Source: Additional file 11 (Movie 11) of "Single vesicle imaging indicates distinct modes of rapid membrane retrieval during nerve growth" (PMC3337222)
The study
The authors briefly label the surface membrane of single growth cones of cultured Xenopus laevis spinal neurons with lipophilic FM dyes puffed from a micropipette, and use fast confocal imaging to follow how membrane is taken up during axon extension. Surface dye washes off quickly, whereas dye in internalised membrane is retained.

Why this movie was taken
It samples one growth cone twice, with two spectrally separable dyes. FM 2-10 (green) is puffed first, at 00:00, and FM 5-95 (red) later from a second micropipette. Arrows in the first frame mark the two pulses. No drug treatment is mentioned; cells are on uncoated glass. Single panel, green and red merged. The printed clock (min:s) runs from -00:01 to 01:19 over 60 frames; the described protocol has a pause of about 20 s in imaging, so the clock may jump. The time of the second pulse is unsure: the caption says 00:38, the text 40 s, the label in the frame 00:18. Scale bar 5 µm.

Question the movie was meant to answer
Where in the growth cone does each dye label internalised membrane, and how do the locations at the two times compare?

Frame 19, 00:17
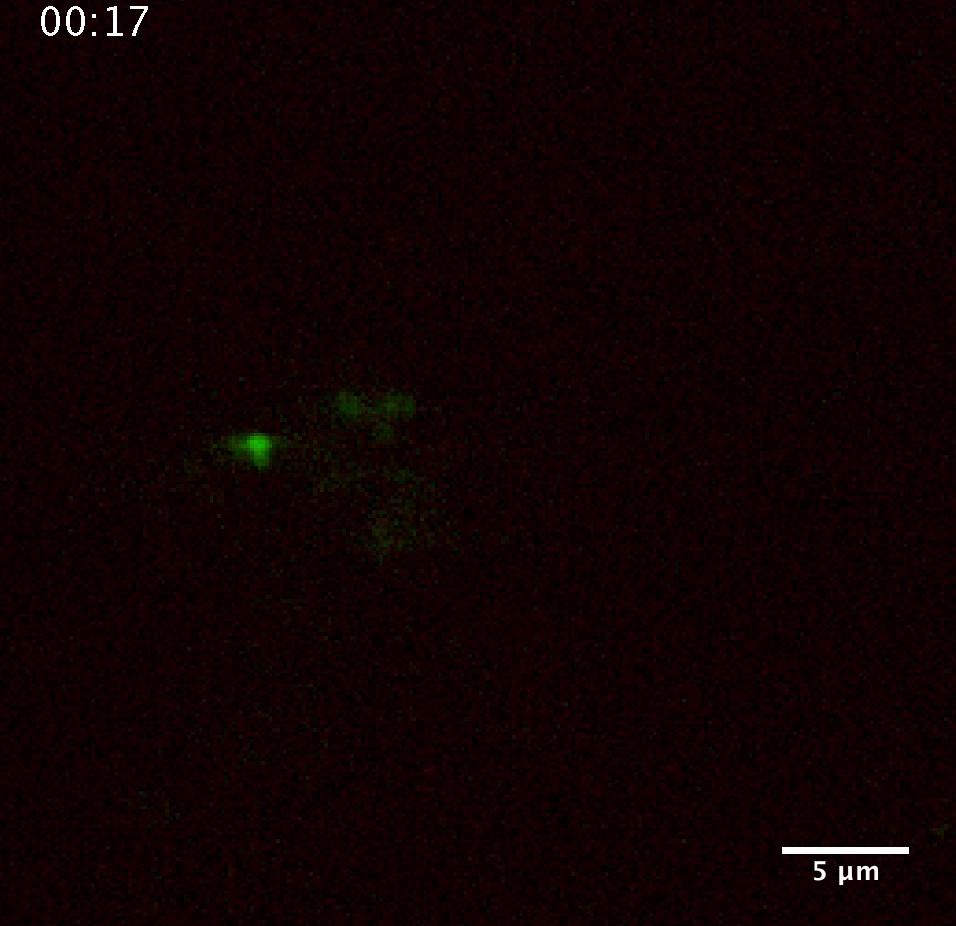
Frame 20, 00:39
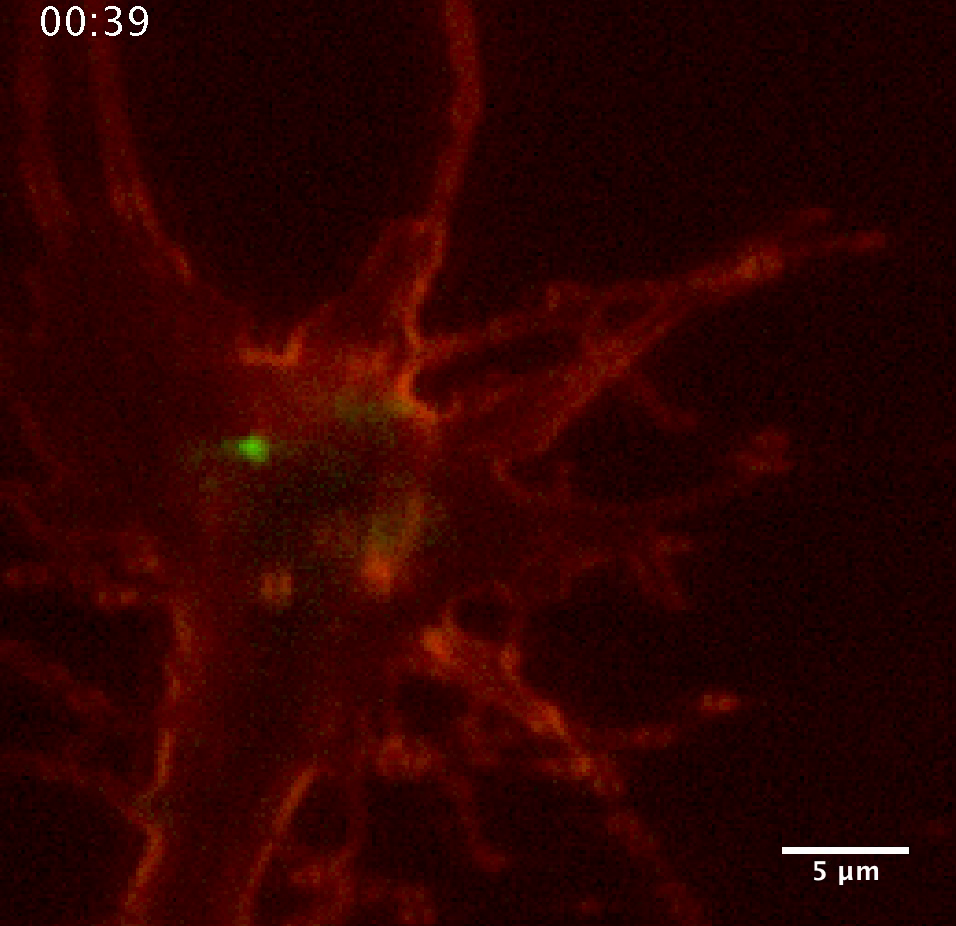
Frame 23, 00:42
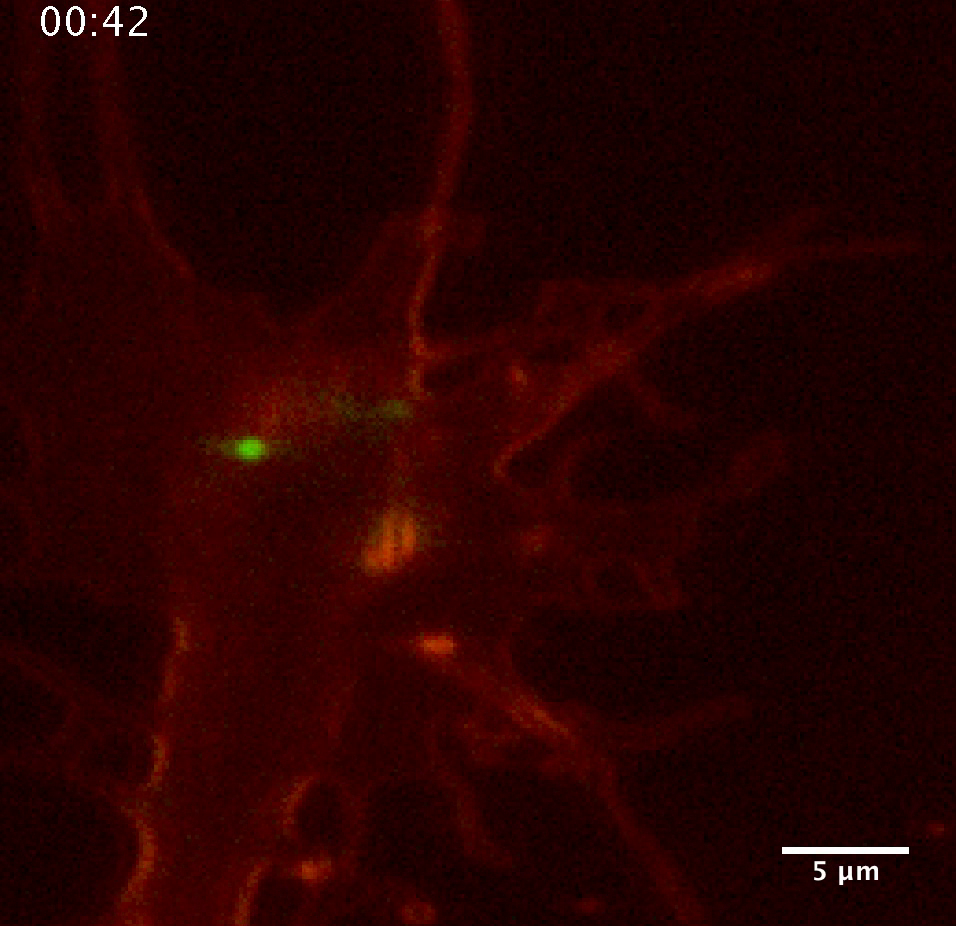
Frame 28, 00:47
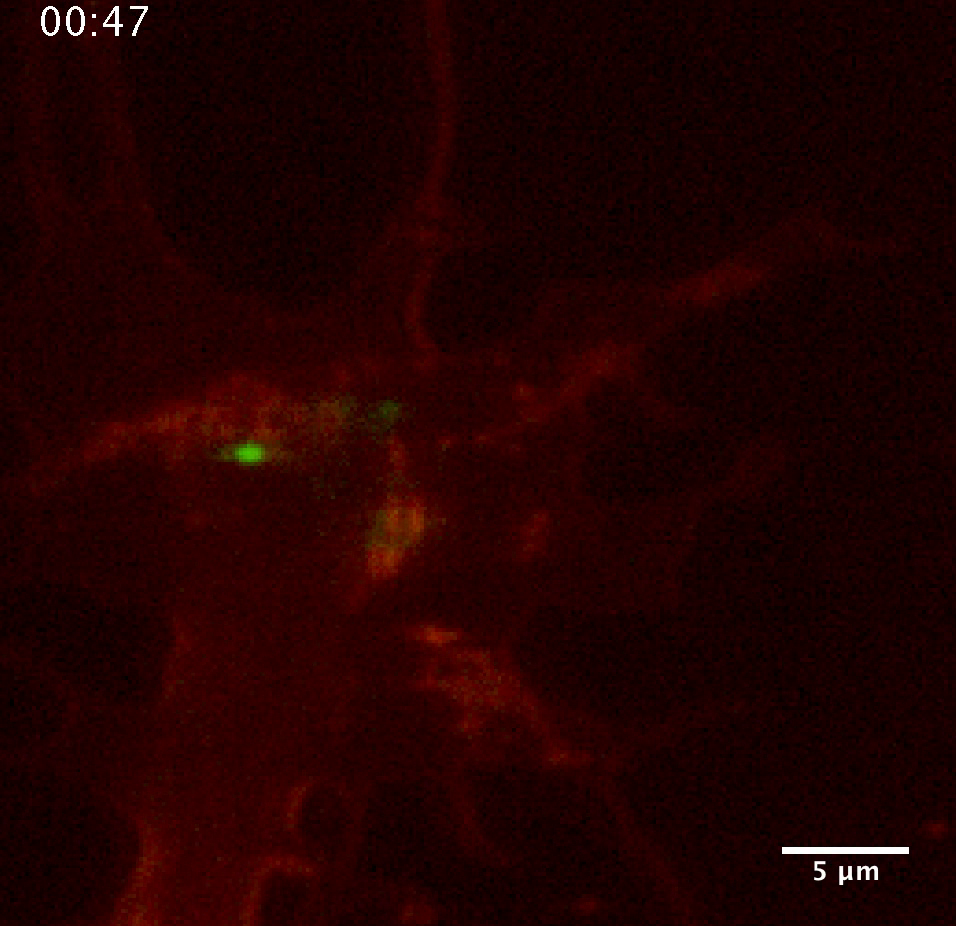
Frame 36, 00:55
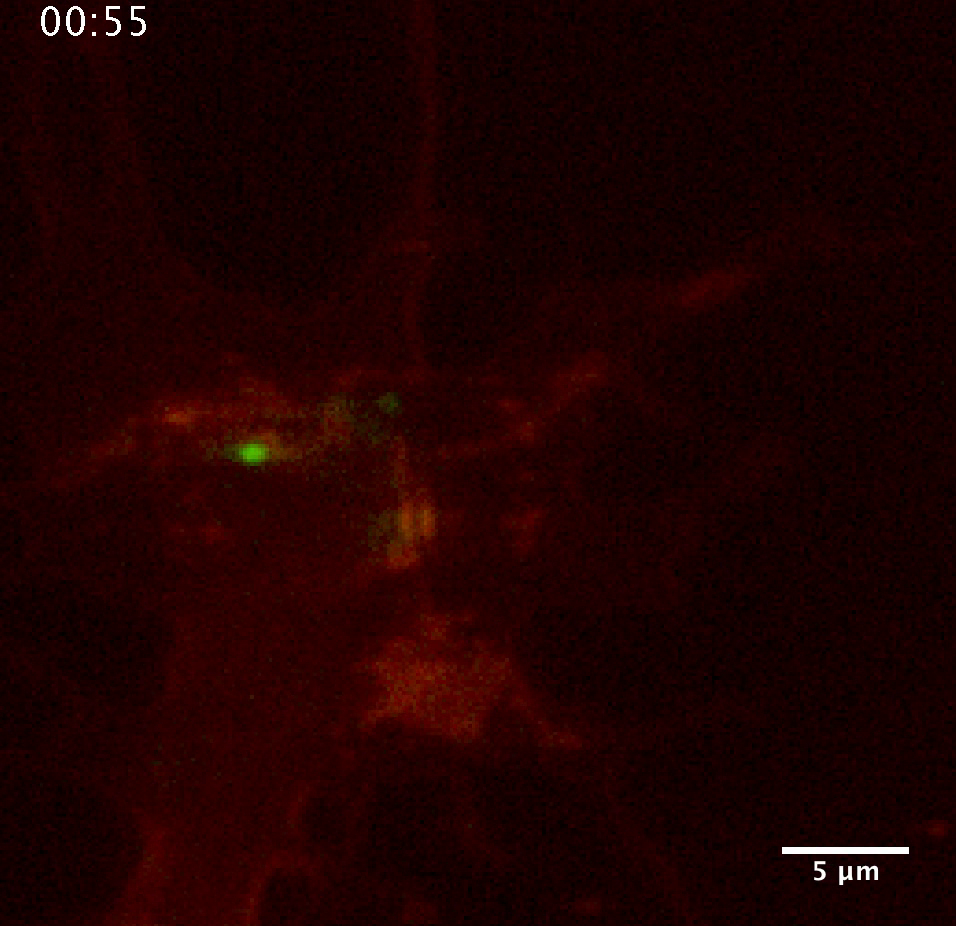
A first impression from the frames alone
A delayed patch of FM 5-95 grows axonward and gains signal without new dye. Seen: a small bright spot becomes a mottled patch between about 00:45 and 00:53, several seconds after surface labelling peaked, while other membrane fades. My earlier measurements put its signal gain above twofold. Inference: labelled surface is being recruited from elsewhere, for example by collapse of the lateral veil and filopodia into ruffles. This could be a membrane reservoir that buffers tension rather than endocytosis, so dye-retention assays can mistake surface gathering for uptake.

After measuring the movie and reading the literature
A late patch of dyed membrane spreads
In one growth cone, a few seconds after brief staining, one side region brightens and spreads as a mottled sheet while most other membrane fades; it resembles the membrane-fold and filopodium collapses the source paper already describes, but whether the membrane was taken up or only folded could not be tested.

What cannot be tested comes first. This is one event in one growth cone, in one optical plane. Whether the membrane was internalised, and whether it came from above the plane, needs z-stacks, DIC and a quencher or dextran co-pulse, and none exist for this cell.

What is seen is clear. After FM 5-95 labelling peaks at frame 21, the area at the base of the lower lateral process dims, then brightens 1.7-fold over its final outline and nearly threefold in its proximal core. Its area grows at every threshold tried, and its proximal edge moves at 23-28 µm/min before slowing to about 4. Processes elsewhere drop to about half. Drift, saturation and a new dye supply do not explain it. One correction: the bright spot stays put, and the patch comes from the neighbouring strand, which breaks at frame 25 and frays sideways.

Where the membrane came from is open. Visible dye in a local box rises 13-21% with four background choices, and the surround does not fall, as a local donor would. Near filopodia lost no more than far ones. This favours a fold or loose filopodium falling into the plane. Against that, a wider box is flat (0.99-1.04), as redistribution would give, unless it should have faded like the control membrane. I therefore hold collapse or folding at about 50%, entry from outside the plane at about 35%, and recruitment within the plane at 25%; these overlap.

Whether it is uptake is also open. The patch outlasts exposed processes but not flat shaft surface (0.64 against 0.67), and its speckle is steadier than the shaft's but less steady than the mid cluster's. Tension was not measured. Late ventral staining is weaker, since the first dye showed no late rise there.

The time course repeats in 1 of 5 other movies: in Movie 2 an edge brightens late and breaks up within seconds. Its integrated signal did not rise, so net gain repeats in none. The authors present that event as a ruffle followed by vesicles (Fig 3) and describe collapsing filopodia (Fig 4). They mark this very patch in Fig 8B' and count it in the binary map, without reporting that it was still spreading at 0:50.

It is thus another example of a process the paper describes. What remains is a caution limited to this cell: a threshold at one time cannot separate folded surface from vesicles. In another cell type the two steps can be uncoupled.

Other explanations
Readings overlap, so the figures do not sum to 1.
(a) Endocytic hot-spot of nascent vesicles, the authors' reading: 50% as at least part of the signal. For: Fig 8B' arrow; speckle persists (0.62 at lag 1, 0.25 at lag 12; shaft 0.28, 0.03); keeps 0.64 from f35 to f59 against 0.44-0.48 in exposed processes. Against: flat shaft surface keeps 0.67; speckle less stable than the mid cluster (0.84, 0.55); no puncta resolved.
(b) In-plane recruitment from veil and filopodia (first reader): 25%, raised from my first draft. For: wide-box total conserved (0.99-1.04). Against: near filopodia kept 0.51-0.55 and 0.72-0.82 of signal, far ones 0.50-0.69, so near ones lost no more; the immediate surround did not fall.
(c) Tension-buffering reservoir: under 10%; nothing here measures tension.
(d) Late staining of ventral membrane or a cleft: 10%. For: paper reports ventral labelling lags slightly. Against: FM 2-10 there only decayed; spread follows strand rearrangement.
(e) Whole-field focus change, drift or new dye: under 5%. A local focus change is part of the best explanation and is not excluded.
(f) Retained FM 2-10: rejected; green in the patch follows the same relation to red as other membrane up to about f40 where both can be compared, so bleed-through.

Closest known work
Nearest, opened: PMC3337222 (source). Same: ruffle or filopodium collapse followed by mottled or vesicle signal (Figs 3, 4), and this very patch (Fig 8). Left as new: its kinetics and dye budget in 1 event, and that the frame used for the binary map falls during spreading. PMC8355319 (opened, passages): ruffle collisions make macropinosomes; with PI3K blocked, unsealed cups collapse back, so gathering and sealing separate; other cells, lattice light-sheet. PMC11006906 (opened, opening passages): surface-connected tubular reservoirs supply ruffles; other system. PMC5481797 (abstract only): propagating circular dorsal ruffles, not growth cones. PMC11507850 and PMC2830936 (abstracts only): ruffles and endocytosis.

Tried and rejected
Retained FM 2-10: rejected. Drift or new dye: rejected. Dye budget with four backgrounds: local gain robust, wide box flat, so source not settled. Near-versus-far filopodium loss: no extra loss nearby. Movie 2 net gain: came out negative. Destaining rate as a test of internalisation: not decisive. Late-riser detector: unspecific. Searches for FM uptake mistaken because of surface folds found no growth-cone case.

